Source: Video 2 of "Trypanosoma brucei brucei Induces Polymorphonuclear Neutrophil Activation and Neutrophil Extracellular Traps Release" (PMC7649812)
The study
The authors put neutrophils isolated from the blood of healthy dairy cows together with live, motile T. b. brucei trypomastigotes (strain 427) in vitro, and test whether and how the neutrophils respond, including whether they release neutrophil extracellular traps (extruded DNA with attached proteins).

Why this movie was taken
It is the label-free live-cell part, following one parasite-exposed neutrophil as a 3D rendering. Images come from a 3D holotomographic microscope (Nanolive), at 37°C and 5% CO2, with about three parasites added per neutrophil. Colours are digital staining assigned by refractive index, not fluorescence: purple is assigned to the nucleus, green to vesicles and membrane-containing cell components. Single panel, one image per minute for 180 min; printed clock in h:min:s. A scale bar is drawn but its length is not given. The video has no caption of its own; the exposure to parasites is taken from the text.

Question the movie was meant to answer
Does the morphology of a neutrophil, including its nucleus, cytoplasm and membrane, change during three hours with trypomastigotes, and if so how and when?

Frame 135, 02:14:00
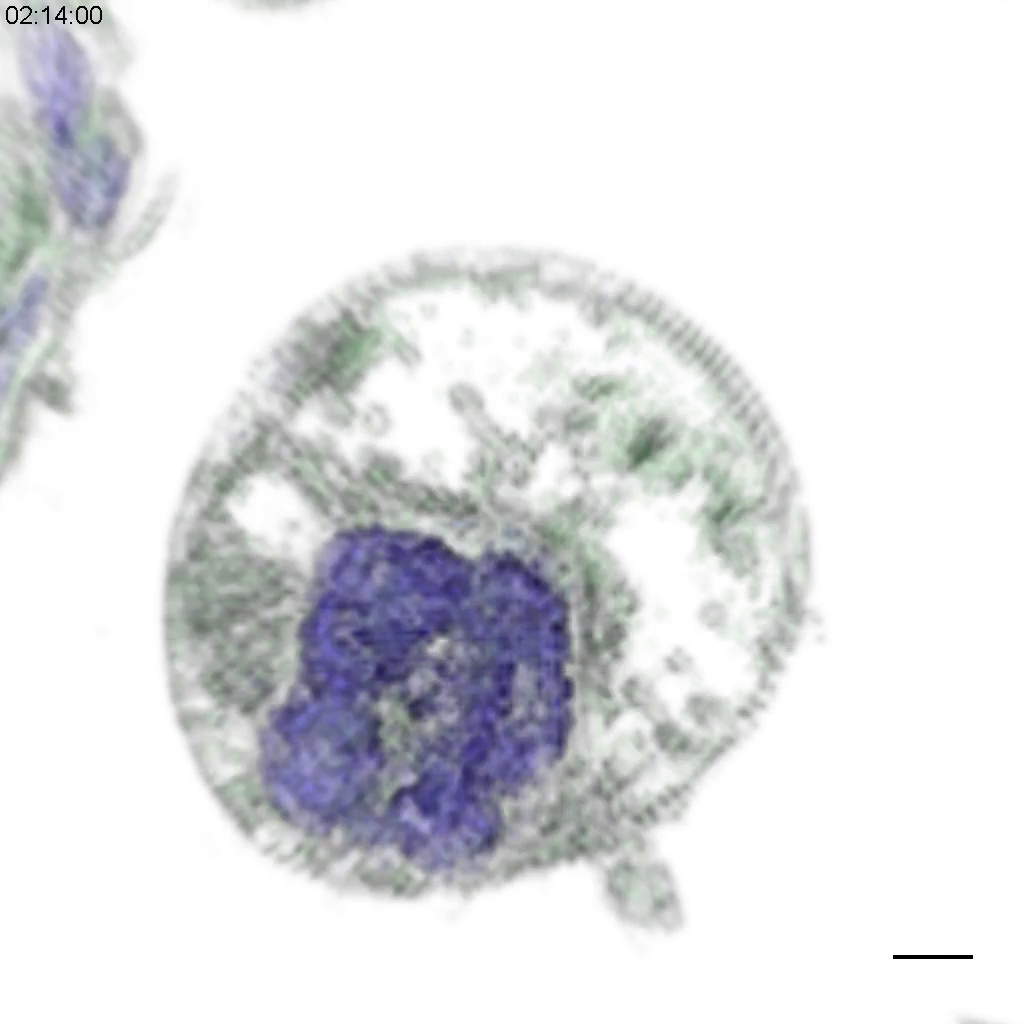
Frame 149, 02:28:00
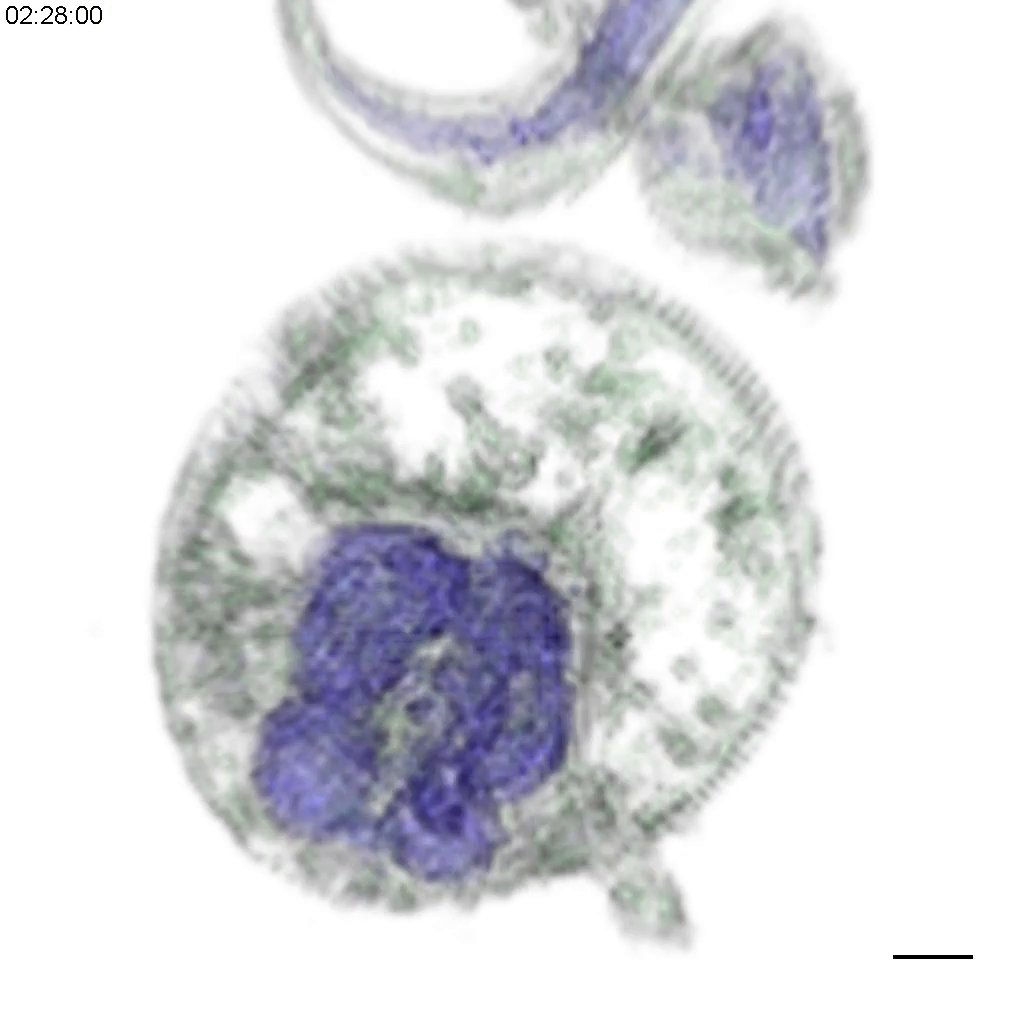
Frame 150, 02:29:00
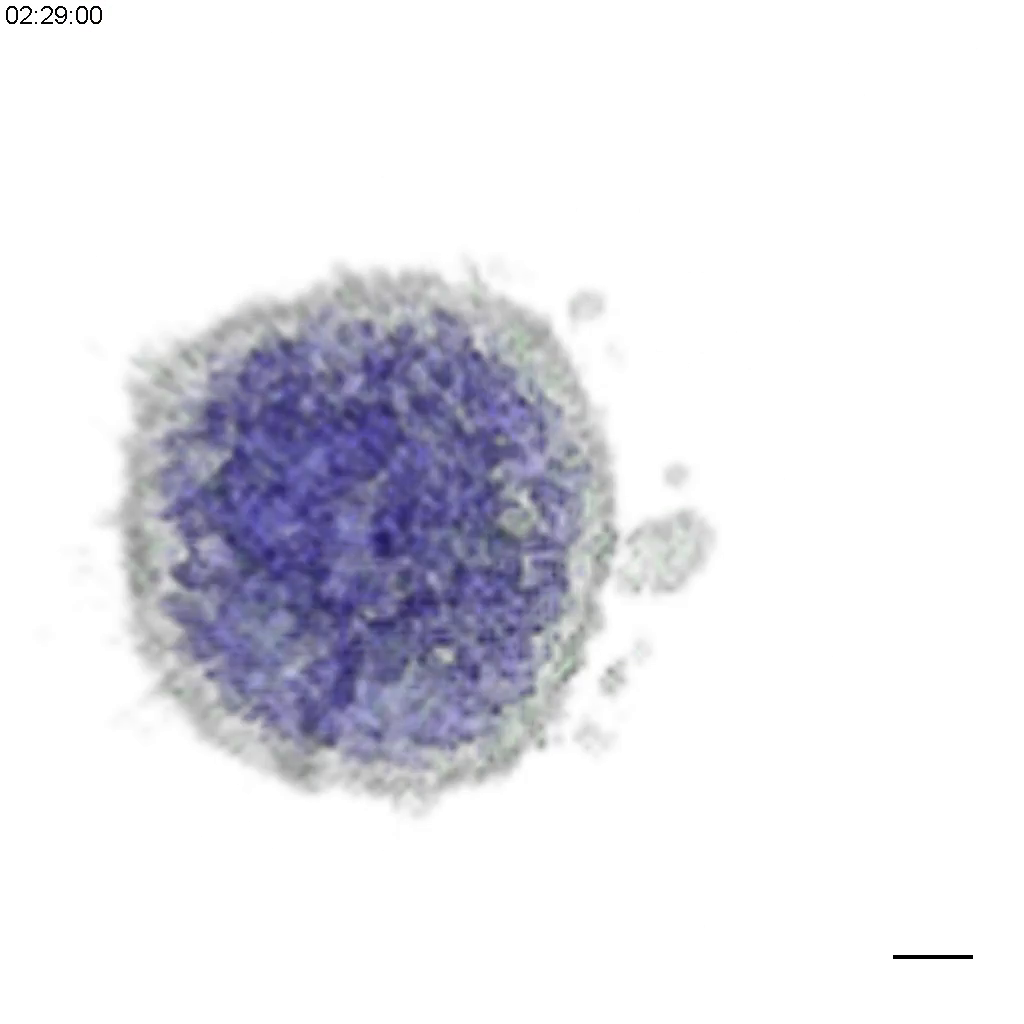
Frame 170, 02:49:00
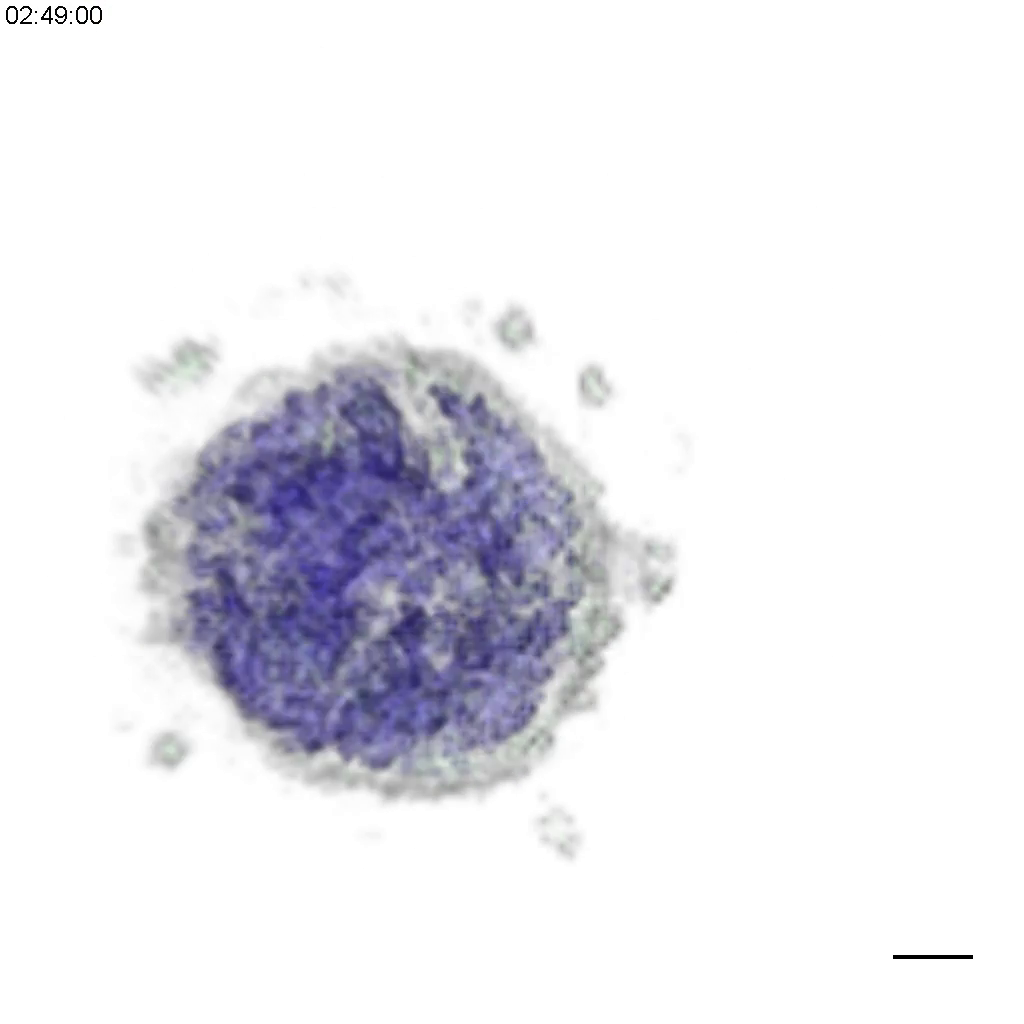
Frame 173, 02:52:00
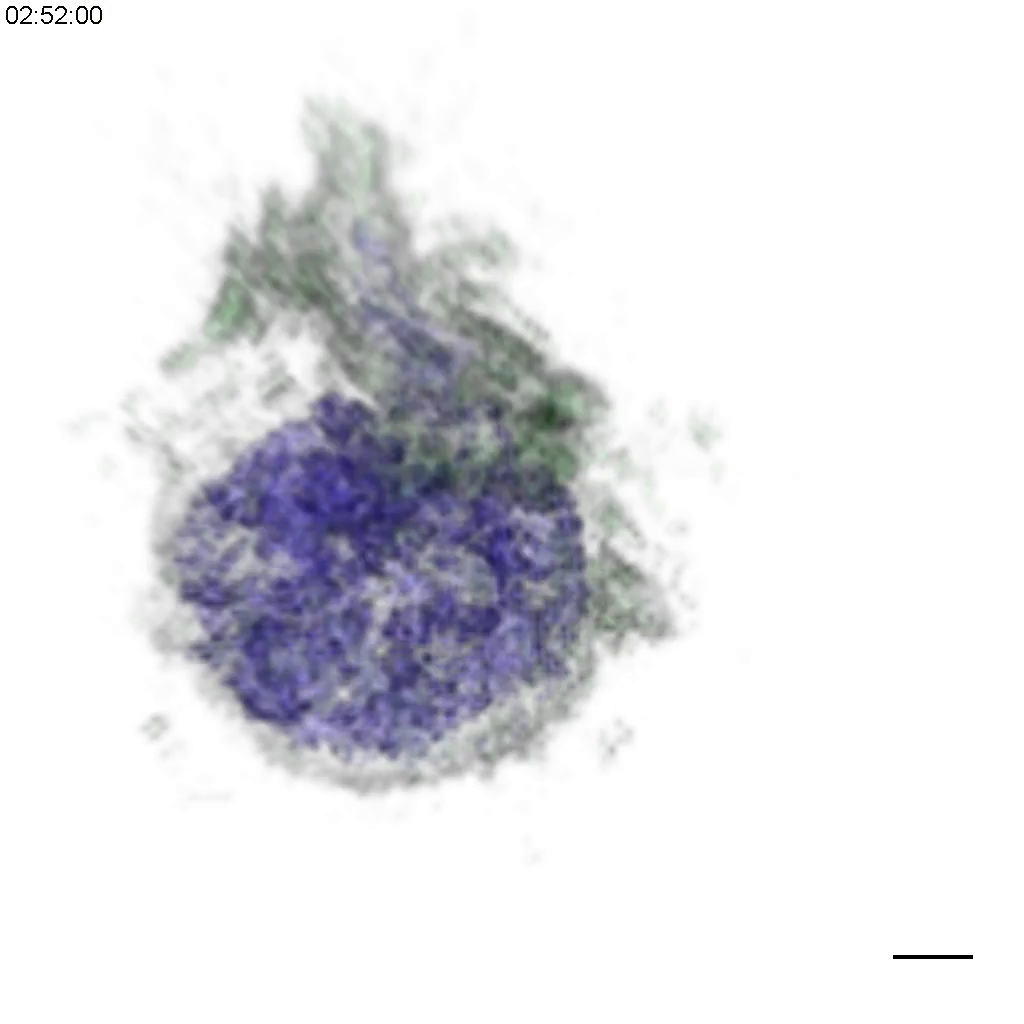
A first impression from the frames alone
The printed order is wrapped round: the rounded, unlobed cell is the start of the experiment, not its end. Seen: in one printed minute the spread, cleared, lobed cell becomes a small dense sphere, and both parasites vanish. The last printed image matches the first, including the cell's size and neighbouring bodies. From the notes: the companion recording has one constant time offset and never shows the cell rounding up afterwards. Inference: read as printed, the cell appears to lose its nuclear lobes and round up, which imitates the prelude to NET release. In true order it is rounded first, then spreads, leaks and clears. This reverses the biological conclusion.

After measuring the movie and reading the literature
Neutrophil movie is out of time order
The last half hour of this published movie is really its first half hour joined on the end, so the one white blood cell that seems to swell and then shrink to a dense ball actually starts as the ball and ends swollen.

Raw timestamps, the final proof, are unavailable. Everything else points one way, for one cell in one recording.

A neutrophil about to cast a DNA trap is expected to lose its nuclear lobes and round up. Read by its printed clock, this movie seems to show that: a spread, cleared cell becomes, at 02:29, a dense ball. It did not happen. The ball is the same cell at the start.

The step between frames 149 and 150 is the largest of 180, while the last image joins the first as smoothly as neighbours do (correlation 0.971), debris included. Video 1 holds this cell in a wider field, where passing parasites act as an independent clock. Outside the cell, frames 1-149 match Video 1 31 frames later (r=0.70; next 0.31) and frames 150-181 match it 150 frames earlier (r=0.78; next 0.12), even without the most conspicuous visit. The offsets close one 181-image loop. Signals inside the cell gave no lag, and frames 76-100 gave none either. Video 1 is the true order: it runs unbroken where Video 2 is cut, its ends do not join, and this cell's Sytox goes from zero to strong.

In true order the cell stays round for about 35 minutes, then spreads; its DRAQ5 lobes blur and widen at about 60-66 minutes, Sytox enters, and the cytoplasm empties. In 119 of the 120 later Video 1 frames its outline exceeds every early one; the exception is marginal. It ends ballooned. Five neighbours changed less, and no wider claim is made.

One part of the first reading is wrong. The round cell is not unlobed: DRAQ5 shows a lobed ring then. Purple is a refractive-index class filling most of the compact cell, so it does not measure the nucleus.

The paper does not mention the wrap and relies on it. Figure 4C's '180 min' panel is frame 181, about 30 minutes by Video 1; the text calls it nuclear expansion, later degeneration. '24 min' is about 55. '154 min' matches, by eye, the image printed 01:54, probably a misread clock.

'Reverses the biological conclusion' is too strong. Dye entry in Video 1 and the fixed-cell assays (Figure 5) do not depend on Video 2's order. What falls is the late-stage reading of one cell and its panel times. Human trap release includes late rounding (PMC6138659); this cell lends no support to that step. No correction was found. The cause, perhaps an export started part-way through, and the type of death are untested.

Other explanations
1. Real rounding-up in under 1 min. For: human neutrophils round up before NET release (PMC6138659). Against: Video 1 shows this cell spread and Sytox-positive to the end; frames 150-181 match Video 1's start. About 0.01.
2. Another cell, stage jump or focus change at 150. Against: continuous knob, 181 joins 1, and frames 151-180 resemble this same cell early in Video 1 (0.859). Under 0.01.
3. Video 1 is the wrapped one. Against: the cut is inside Video 2 and between Video 1's ends; Sytox would have to fall from full to zero. For: only that DRAQ5 is not monotonic (it dims in the first minutes, and falls in 50 of 115 late steps; Sytox in 24 of 115), which suits focus, bleaching and saturation. About 0.01.
4. Rendering threshold change at 150. Against: outlines and neighbours change too; Video 1 grey images show the same shapes early. Under 0.01.
5. The cell recovers, so 181 merely resembles 1. Against: debris matches, and the lags come from outside the cell. Under 0.01.

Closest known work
PMC7649812 (opened): nearest; same recording, wrapped times used in Figure 4C, no statement of the order. New: the wrap, its offsets, and the three affected panel times. Two searches found no corrigendum, limited to openly licensed titles and abstracts.
PMC6138659 (passages opened): human NETosis: lobed nucleus, chromatin swelling, rounding, rupture. Same: lobes lost and DNA area grows. Differs: rounding is late there; in this 1 cell the dense round state is early and none follows within 3 h.
PMC10317692 and PMC10470472 (passages opened): same instrument, bovine neutrophils with other parasites; frame order not at issue.
PMC6994697 (not opened; seen): quantitative-phase imaging of lytic death, a likely parent class for the swelling.

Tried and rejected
Raw image correlation could not pick a lag (flat, 0.67-0.74 over lags); it followed cell shape. Residuals fixed this, but residuals inside the cell gave no lag: the timing evidence comes from parasites and debris outside it. Whole-crop r for frames 150-181 was weak (0.133) until the cell was masked out. Window 76-100 gave nothing. My hand estimate of +32 was replaced by the measured +31. DRAQ5 area after about frame 80 was not used (saturated at 255). DRAQ5 has no trend before frame 65 (rank correlation -0.055). Figure panels were matched to frames by eye only (figures are not in the sandbox). A quick look at 5 neighbouring cells at six times showed modest, mixed area changes, so the ballooning is not claimed for them.

